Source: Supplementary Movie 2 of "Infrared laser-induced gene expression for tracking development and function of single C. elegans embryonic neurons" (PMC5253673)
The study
The authors heat one precursor cell in a C. elegans embryo with an infrared laser for 5 min, switching on a heat-shock-driven gene in that cell and its few descendants, so that single cells can be followed by time-lapse.

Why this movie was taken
It follows cells whose development was largely undescribed. The strain carries hsp-16.2::myr-mCherry and the nuclear marker UNC-130-GFP. The precursor ABplpaapa was heated at the AB128 (about 200-cell) stage; its labelled descendants are the neurons AVB, RIV and CEM and the glial cell AMso. The greyscale fluorescence is membrane-bound mCherry. The same fluorescence views appear twice, annotated on the left (AVB blue, RIV green, CEM orange) and unannotated on the right. Each set has a main view, a top view (X-Z projection) above it and a side view (Y-Z projection) to its left. Far right: transmitted light image of the embryo, which turns inside its eggshell. Spinning-disc confocal, one stack every 5 min. Clock: approximate hours:minutes after fertilization (06:10 to 08:55), set from the comma stage (07:10). No scale bar is given.

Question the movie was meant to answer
How do the labelled cells move and change shape over time, and how do their processes form?

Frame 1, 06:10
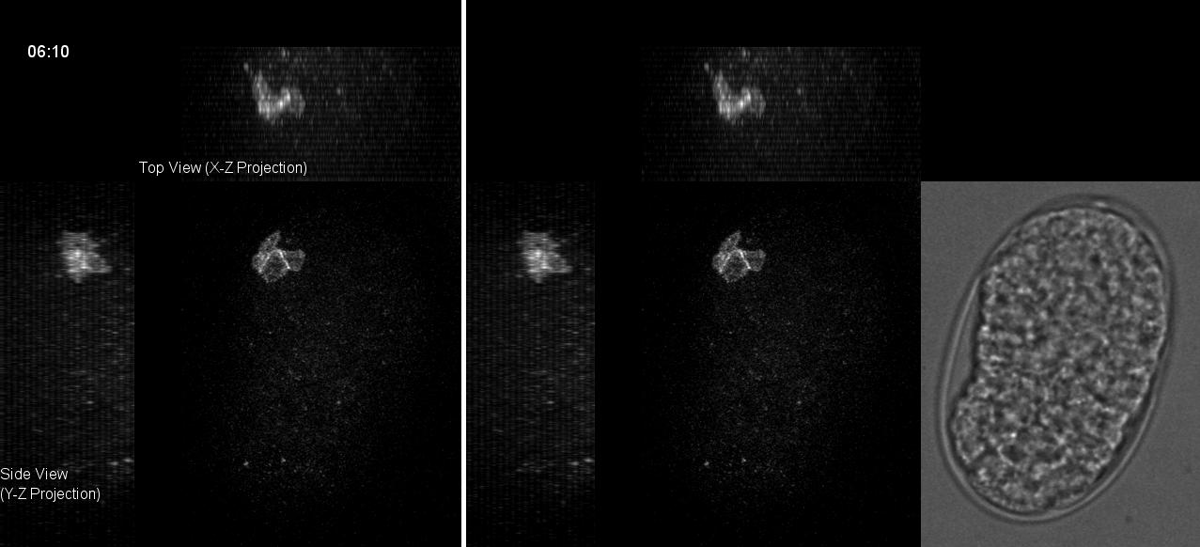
The labelled neural lineage is still a compact cluster of cells in the future head, with no clear axon or dendrite yet. One precursor, ABplpaapa, was heated at about 200 cells. Heat shock normally activates the transcription factor HSF-1, which drives the hsp-16.2 promoter; the resulting myristoylated mCherry anchors in the membrane and passes to the daughters, so it outlines only this family.

The sisters and cousins have very different fates. In other work, AVB is a command interneuron for forward movement, RIV helps drive turning, AMso is a socket glial cell of the amphid sense organ, and CEM is a male sensory neuron that dies in hermaphrodite embryos. The movie tests how such close relatives separate, take up positions and grow processes.

Here roughly four polygonal profiles are packed together, and the lines between them are brightest, as expected where two labelled membranes abut. The top view shows the group bent through the depth of the head, with one cell tapering at its edge; that could be an early protrusion or just the cell's shape. The embryo, an hour before comma stage, is a broad mass with a shallow indentation on one flank, so elongation has barely begun. Identities cannot yet be assigned from shape.

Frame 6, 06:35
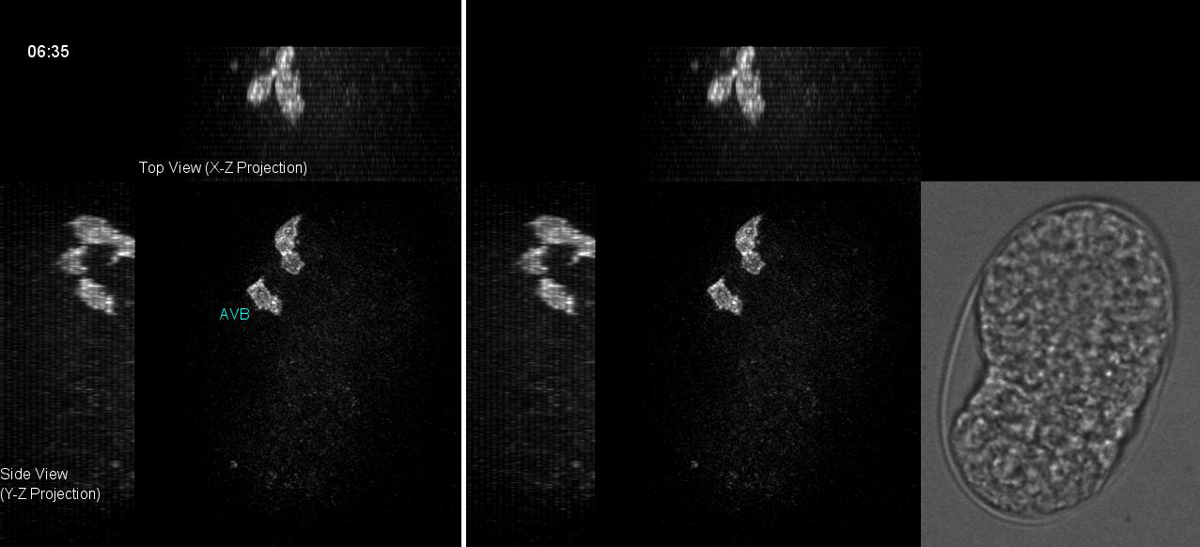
AVB has broken away from its relatives and moved toward the tail, its first clear step toward its own position. The cluster stretches first, then AVB draws out with a pointed leading edge, stays joined to the others by a thin trailing strand, and by 06:35 sits across a dark gap. The side view shows the gap too, so the separation is not just a projection effect. In other work AVB and RIV briefly join the rosette of amphid neurons and then leave it (PMC6400498); AVB's departure could be that release, but the rosette is unlabelled here.

The pointed front and the stretched, then lost, rear link suggest active migration: actin-driven protrusion ahead, with adhesion to its relatives released behind. Pushing by unlabelled neighbours could also contribute. Turning of the whole embryo is a poor explanation, because its outline barely rotates while AVB leaves the other cells behind.

Those cells stay near the front of the head, still touching and spread through its depth. The strand has gone, so it was probably a trailing tail rather than an axon. AVB is not simply compact again, though: a blunt lobe now reaches sideways from its leading end and into the depth of the head, perhaps the first sign of an axon. The body indentation has deepened as the embryo approaches comma stage.

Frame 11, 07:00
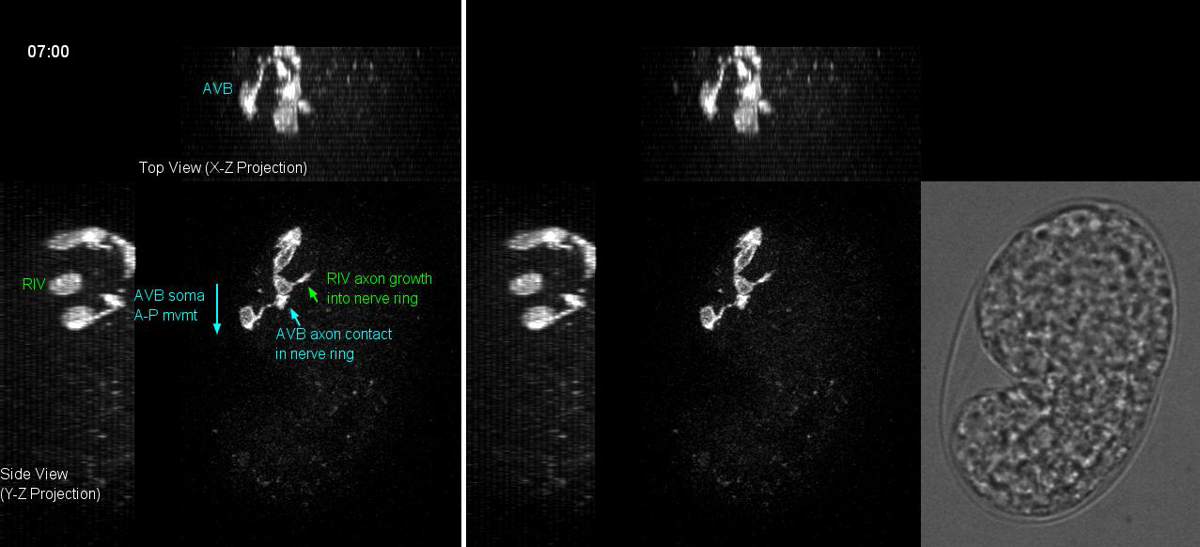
AVB and RIV are building their first axons, but in different ways. The blunt lobe at AVB's leading end stretches sideways toward the position annotated as the nerve ring, and by 06:45 the cell is a dumbbell: soma, thinning neck and swollen tip. The tip then stays almost fixed while the soma slides further toward the tail, so the neck becomes an oblique, drawn-out axon. This fits retrograde extension, in which an adhesive tip anchors and the moving soma pays out the axon behind it; some tip-driven growth at the start is likely. The leading protrusion therefore seems to have become the axon tip. None shows on the soma as it moves on, so the later soma movement is probably not protrusion-led.

RIV instead sends a fine process away from its soma from 06:45, with a forked tip by 06:55, resembling a growth cone advancing into the ring. AVB's tip seems to touch RIV, but the side view places them at different depths. The body fold has deepened toward comma stage.

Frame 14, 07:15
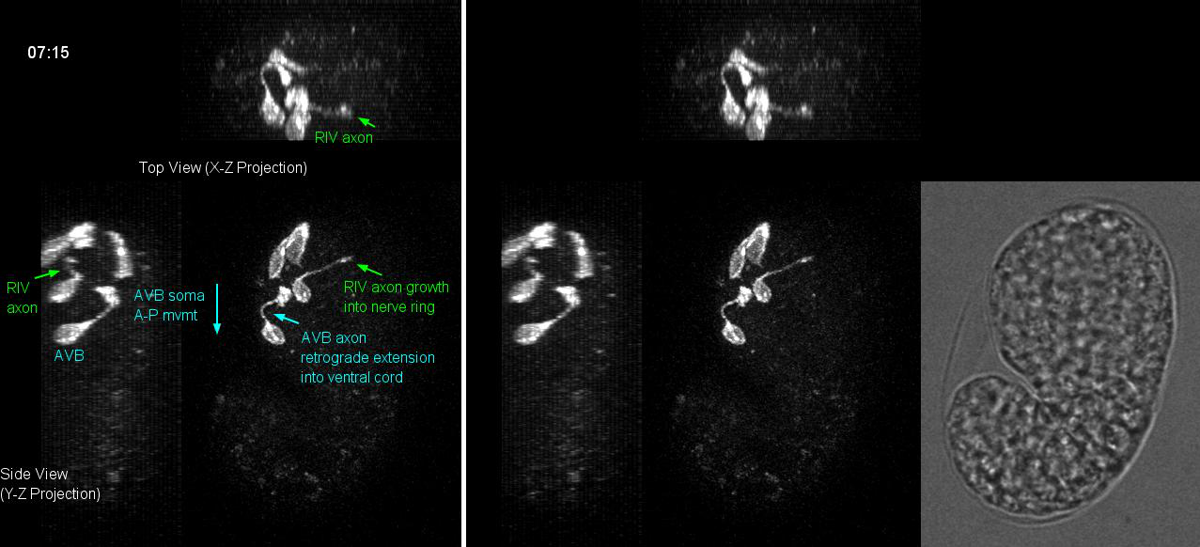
AVB keeps paying out its axon behind a moving soma, and the axon now has two segments. Its swollen tip hardly moves along the body axis while the soma slides further toward the tail, more than doubling their separation along that axis. The oblique neck becomes a hook: a short stretch in the ring, then a bend into a stretch running tailward, annotated as future ventral cord. This strengthens the anchored-tip idea. The bend suggests that the shaft is also held along its length, probably by adhesion to neighbours, since a free tether under tension would straighten.

RIV's axon roughly doubles in length by advancing at its tip, which carries a small swelling by 07:15, consistent with a growth cone. RIV's soma also separates from the anterior pair, which now resolves as two elongated profiles. The shift of RIV beside AVB's tip, and part of the sideways soma movement, may reflect a roll of the head. Tailward lengthening and tip outgrowth are harder to explain that way. The embryo passes comma stage with a deeper fold.

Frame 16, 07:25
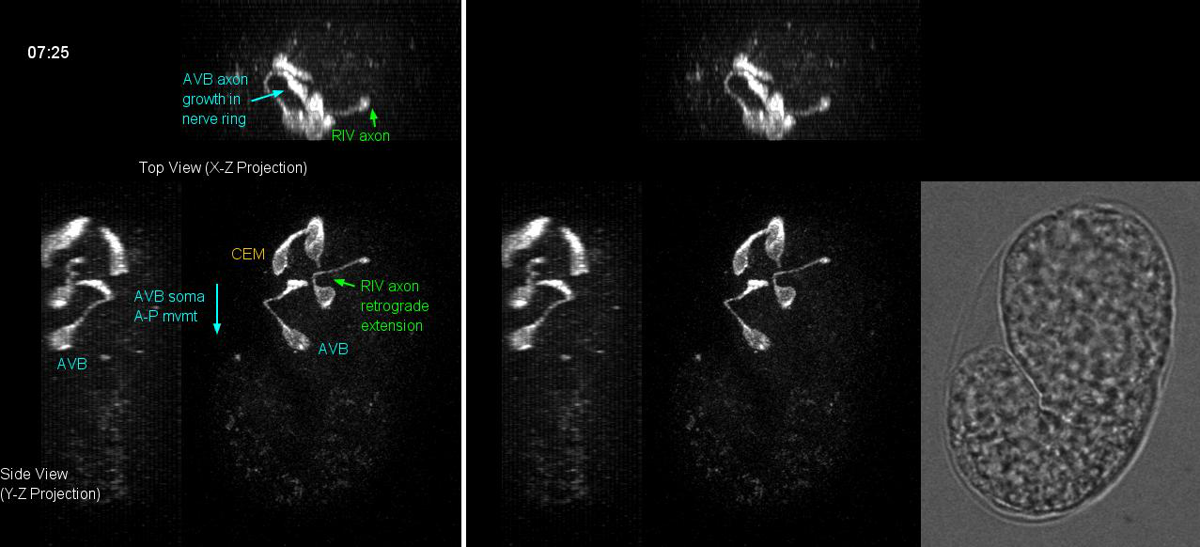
RIV now begins to build its axon in two directions, so the earlier contrast with AVB was too sharp. Its soma slips tailward from a point on the axon, drawing out a thin new neck that meets the ring segment at a bend. The ring segment barely lengthens in the main view, but its swollen tip curves into depth in the top view, so it may still be following the ring. As with AVB, adhesion probably holds the shaft while the soma moves.

AVB lengthens both arms: its ring portion extends, as the top view supports, while the tailward portion straightens between soma and corner. Straight arms suggest tension against a held bend. Sideways shifts shared by RIV and AVB probably include head roll.

CEM's soma parts from its anterior neighbour, probably AMso, but keeps a process arching to a shared front end. This is probably the early dendrite. The front end edges toward the nose while CEM's soma hardly moves along the body, so the dendrite is probably being drawn forward at its tip. In other work, amphid dendrites begin this way: the migrating epidermis tows their tips forward while the somata stay put (PMC6400498). Cephalic sense organs, where CEM dendrites end in males, appear to be positioned by a different mechanism (PMC7900421).

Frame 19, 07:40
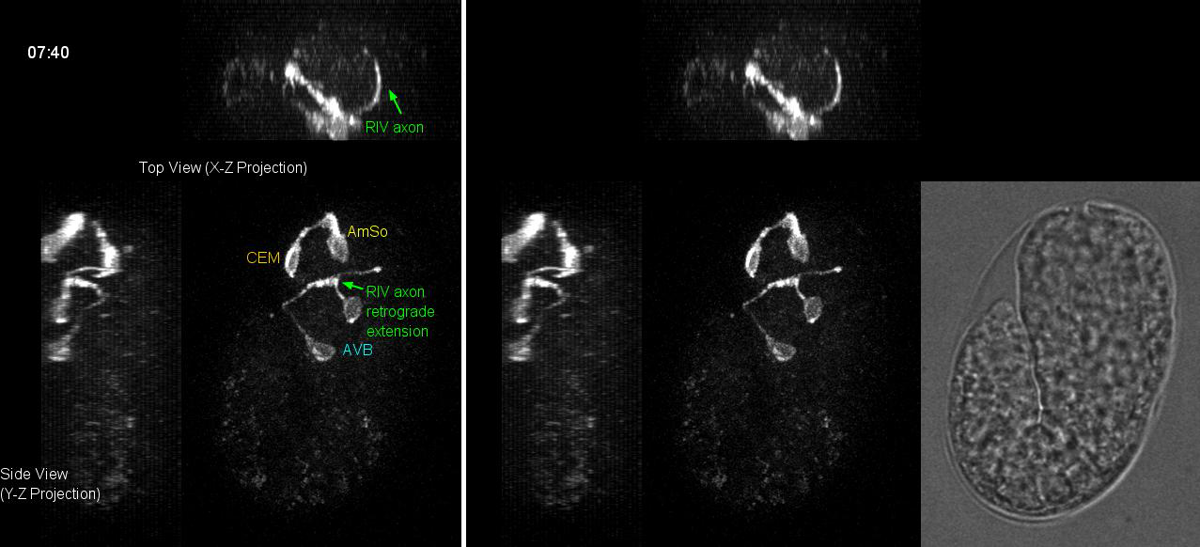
RIV's axon is now wrapping around the nerve ring while its soma keeps paying out the second segment. The main view shows little lengthening because the growth runs through depth: in the top view, the short curved process becomes a long arc. This bears out the earlier guess that the tip was still following the ring. Such a smooth arc suggests a growth cone guided along a curved track, perhaps neighbouring axons or glia. The soma slips further tailward, stretching the neck below the held bend.

AVB's ring segment lengthens strongly toward RIV's bend, and its blunt swollen tip becomes a longer, irregular strand. Tip growth now probably contributes alongside the soma's slower displacement, although head roll may alter the projected length. The two axons overlap, but contact is unproven.

CEM's process thins and lengthens from the front end shared with AMso, now identified. Neither soma has moved back along the body; instead the shared front end lies slightly nearer the nose and CEM and AMso have spread apart sideways, partly through roll. The dendrite is therefore still better explained by a tip carried forward than by a soma backing away from a fixed one. The tail has advanced along the head, so body elongation may add stretch.

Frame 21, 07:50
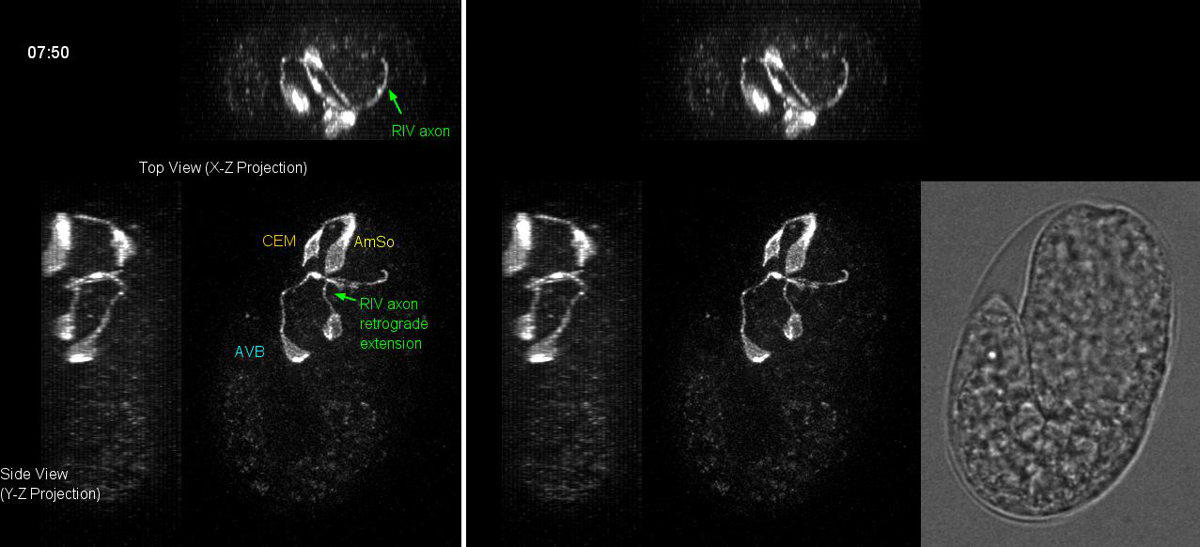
The head rolls about its long axis, exposing axon growth that was hidden in depth. Little moves until 07:45. By 07:50 AVB's and RIV's somata have both swung the same way across the head, AVB further, while CEM and AMso have come close together. Muscle twitching, which in other work begins about 430 minutes after fertilization, near 07:10 on this clock (PMC9448323), could cause so quick a turn.

RIV keeps drawing out its second segment: its soma slips further tailward of the held bend while the neck lengthens and thins, a change along the body axis that roll alone would not give. Its tip now shows a hook in the main view; this may be the far end of the ring arc turned into sight, or steering by the growth cone.

AVB's tailward arm is easier to see but only slightly longer, and its soma does not move tailward. The corner between its two arms looks wider in the main view, and the side view shows the tailward arm crossing depth. A roll would open the angle in this way, so it says little about whether the bend is held. CEM's dendrite only looks shorter: it still spans depth to the shared front end.

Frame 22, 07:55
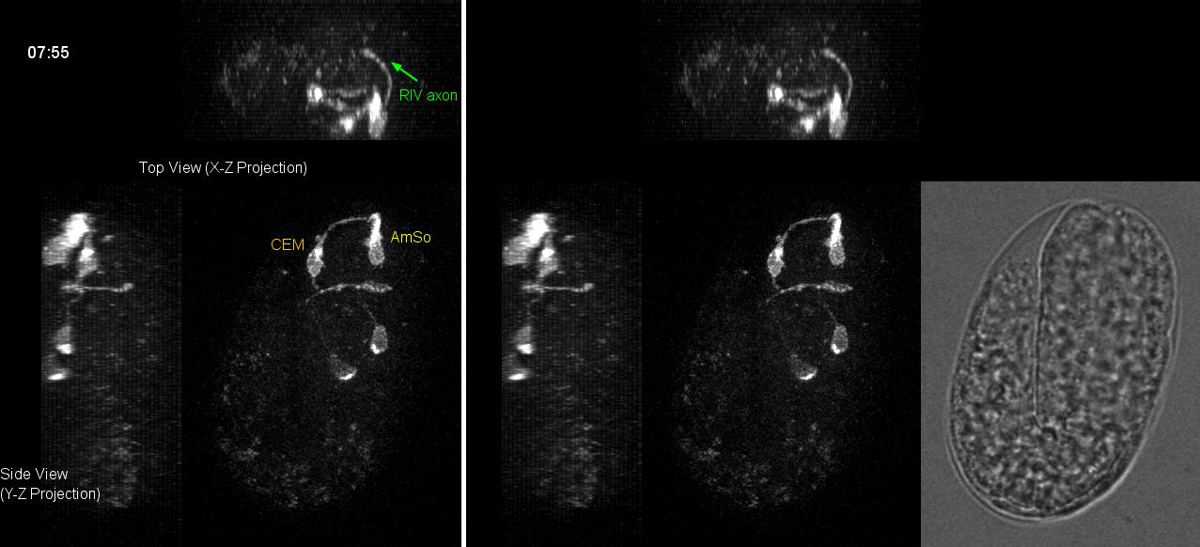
The embryo rolls again, and the new angle shows that the ring axons lie in one plane across the head. In the side view, AVB's and RIV's strands form a flat line at a single level, while the top view still shows RIV's long arc. RIV's hook has gone, so it was probably the far arc seen obliquely rather than steering by the growth cone. All the labelled cells shift sideways together, RIV and AMso further than the deeper CEM, as expected of a roll with some sideways swing.

CEM's dendrite shows again as a long, thin arch to the front end it shares with AMso. CEM's soma has only regained about the spacing from that end it had at 07:45, so its shorter look at 07:50 was a matter of angle and no new dendrite growth is shown. A fine process now joins CEM's rear to the ring, possibly its first axon.

AVB's and RIV's somata lie slightly further tailward of the ring. Their necks have dimmed but can still be traced in places. RIV's has not moved nearer the edge of the imaged volume, so movement during the stack may be the cause; this is not evidence of retraction.

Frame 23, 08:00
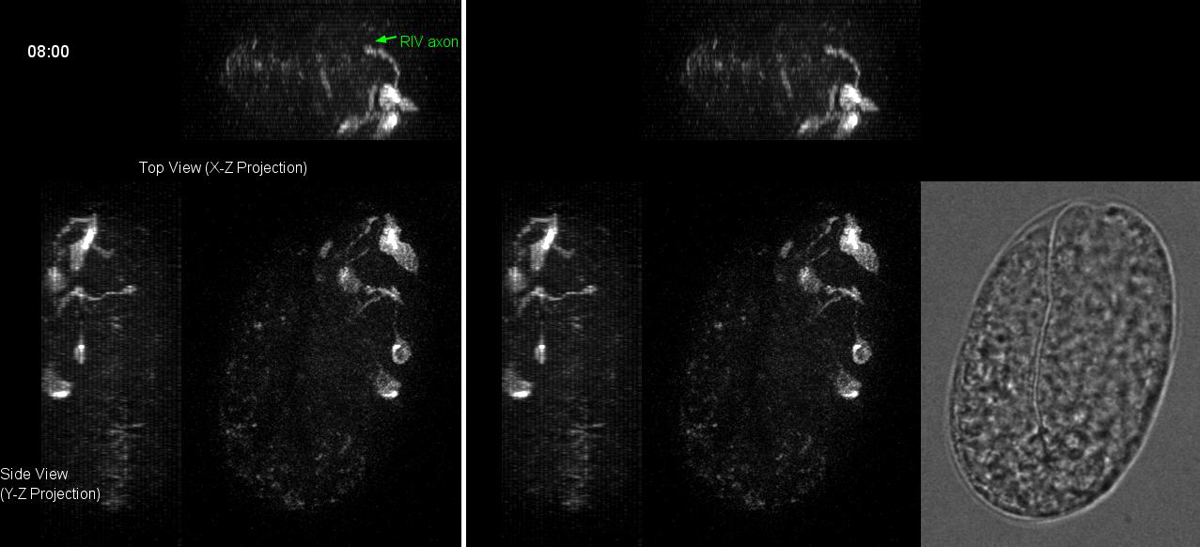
The embryo turns again, and this time it seems to move while the stack is being taken, as expected if muscle twitching has begun. CEM's dendrite appears as two thin strands, AMso looks stepped, and a detached fragment lies beside CEM. These are probably slices of moving cells rather than new branches.

RIV's neck is still faint but can be followed much of the way from soma to ring, so its dimming at 07:55 was not retraction. AVB's soma swings sideways until it lies almost directly behind RIV's, mostly from the turn. RIV's arc persists in the top view without clear lengthening.

The ring strands, flat in the side view before, now fork: one arm continues into depth while another angles tailward, possibly AVB's axon leaving the ring. CEM's soma sits further from the dendrite's front end and closer to the ring; continued soma movement is possible, but the motion makes this step unreliable.

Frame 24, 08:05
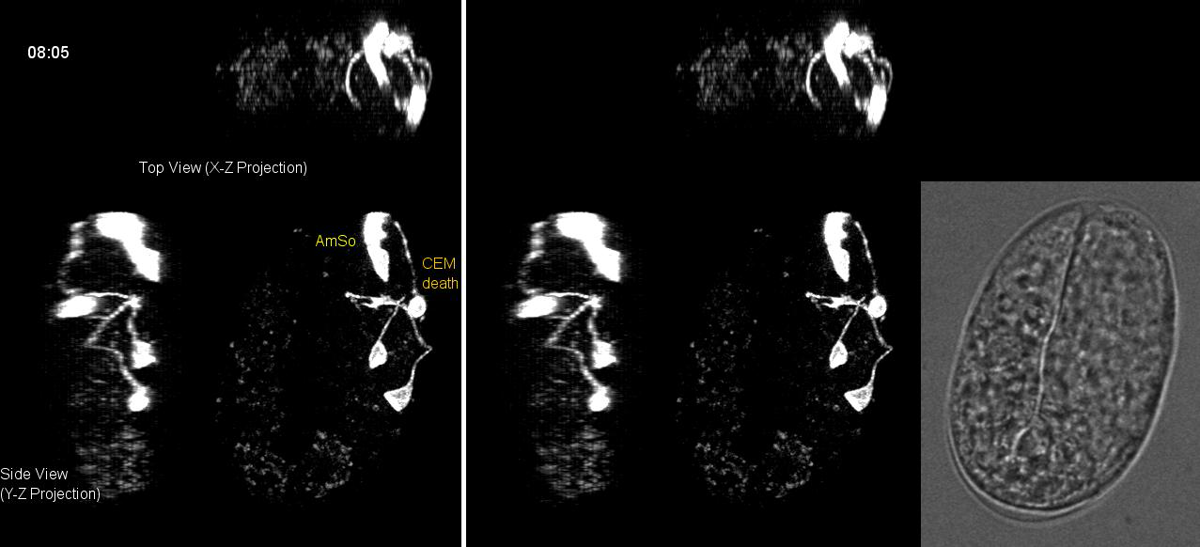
CEM is beginning to look like a dying cell even though it has already built a neuronal shape. Its soma, irregular and patchy at 08:00, now has a compact, rounded outline in the main view with a bright rim, and the movie annotates CEM death here. The side view still shows it drawn out through depth, so it is not yet a ball. Its dendrite persists as a thin, beaded strand to the front of the head, so rounding starts before loss of the process. In other work, hermaphrodite CEMs lack CEH-30 protection, allowing the CED-3 caspase to act. No engulfment is visible.

The head has rolled strongly, putting CEM on AMso's opposite side. The display contrast is also much stronger from here on, so brighter, more solid cells do not mean more label, and very faint processes may be lost. Whole axon paths come into view, rather than growing suddenly. RIV's neck runs directly from soma to ring, while AVB's runs forward to a sharp bend, then crosses depth to the ring. This supports the earlier guess that the fork's tailward arm was AVB's axon. The detached fragment and doubled dendrite are gone, confirming motion artefacts.

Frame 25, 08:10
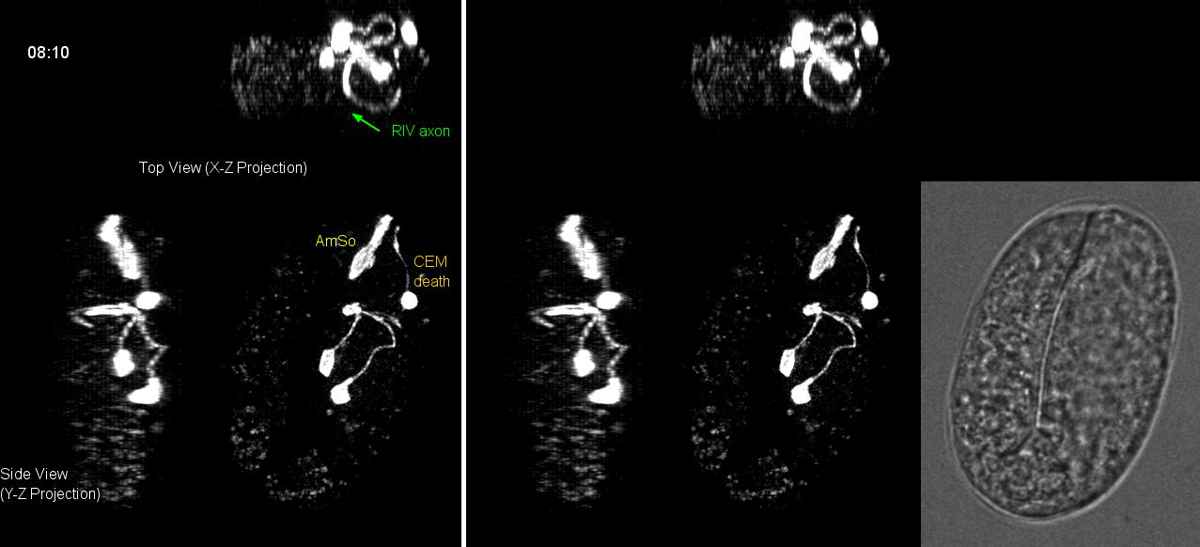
CEM's death is advancing: its soma is now a smooth, uniformly bright ball, whereas at 08:05 it still had a bright rim around a dimmer centre. After another head roll it looks round in the main view and is compact in the side view too, where it was drawn out before, so the rounding is real. The dendrite still reaches the front near AMso, but it is swollen toward its tip and very faint near the soma, suggesting that the process is thinning and beginning to break down. No strand clearly links CEM to the ring now; its first axon may be lost or hidden. Engulfment cannot be judged, since neighbouring cells are unlabelled.

RIV's axon, annotated here, sweeps around much of the nerve ring in the top view. The roll probably reveals much of this path, so the gain in five minutes is uncertain. AVB keeps its sharp bend between soma and ring from this new angle, so the corner is a real feature of its axon, probably held by surrounding tissue.

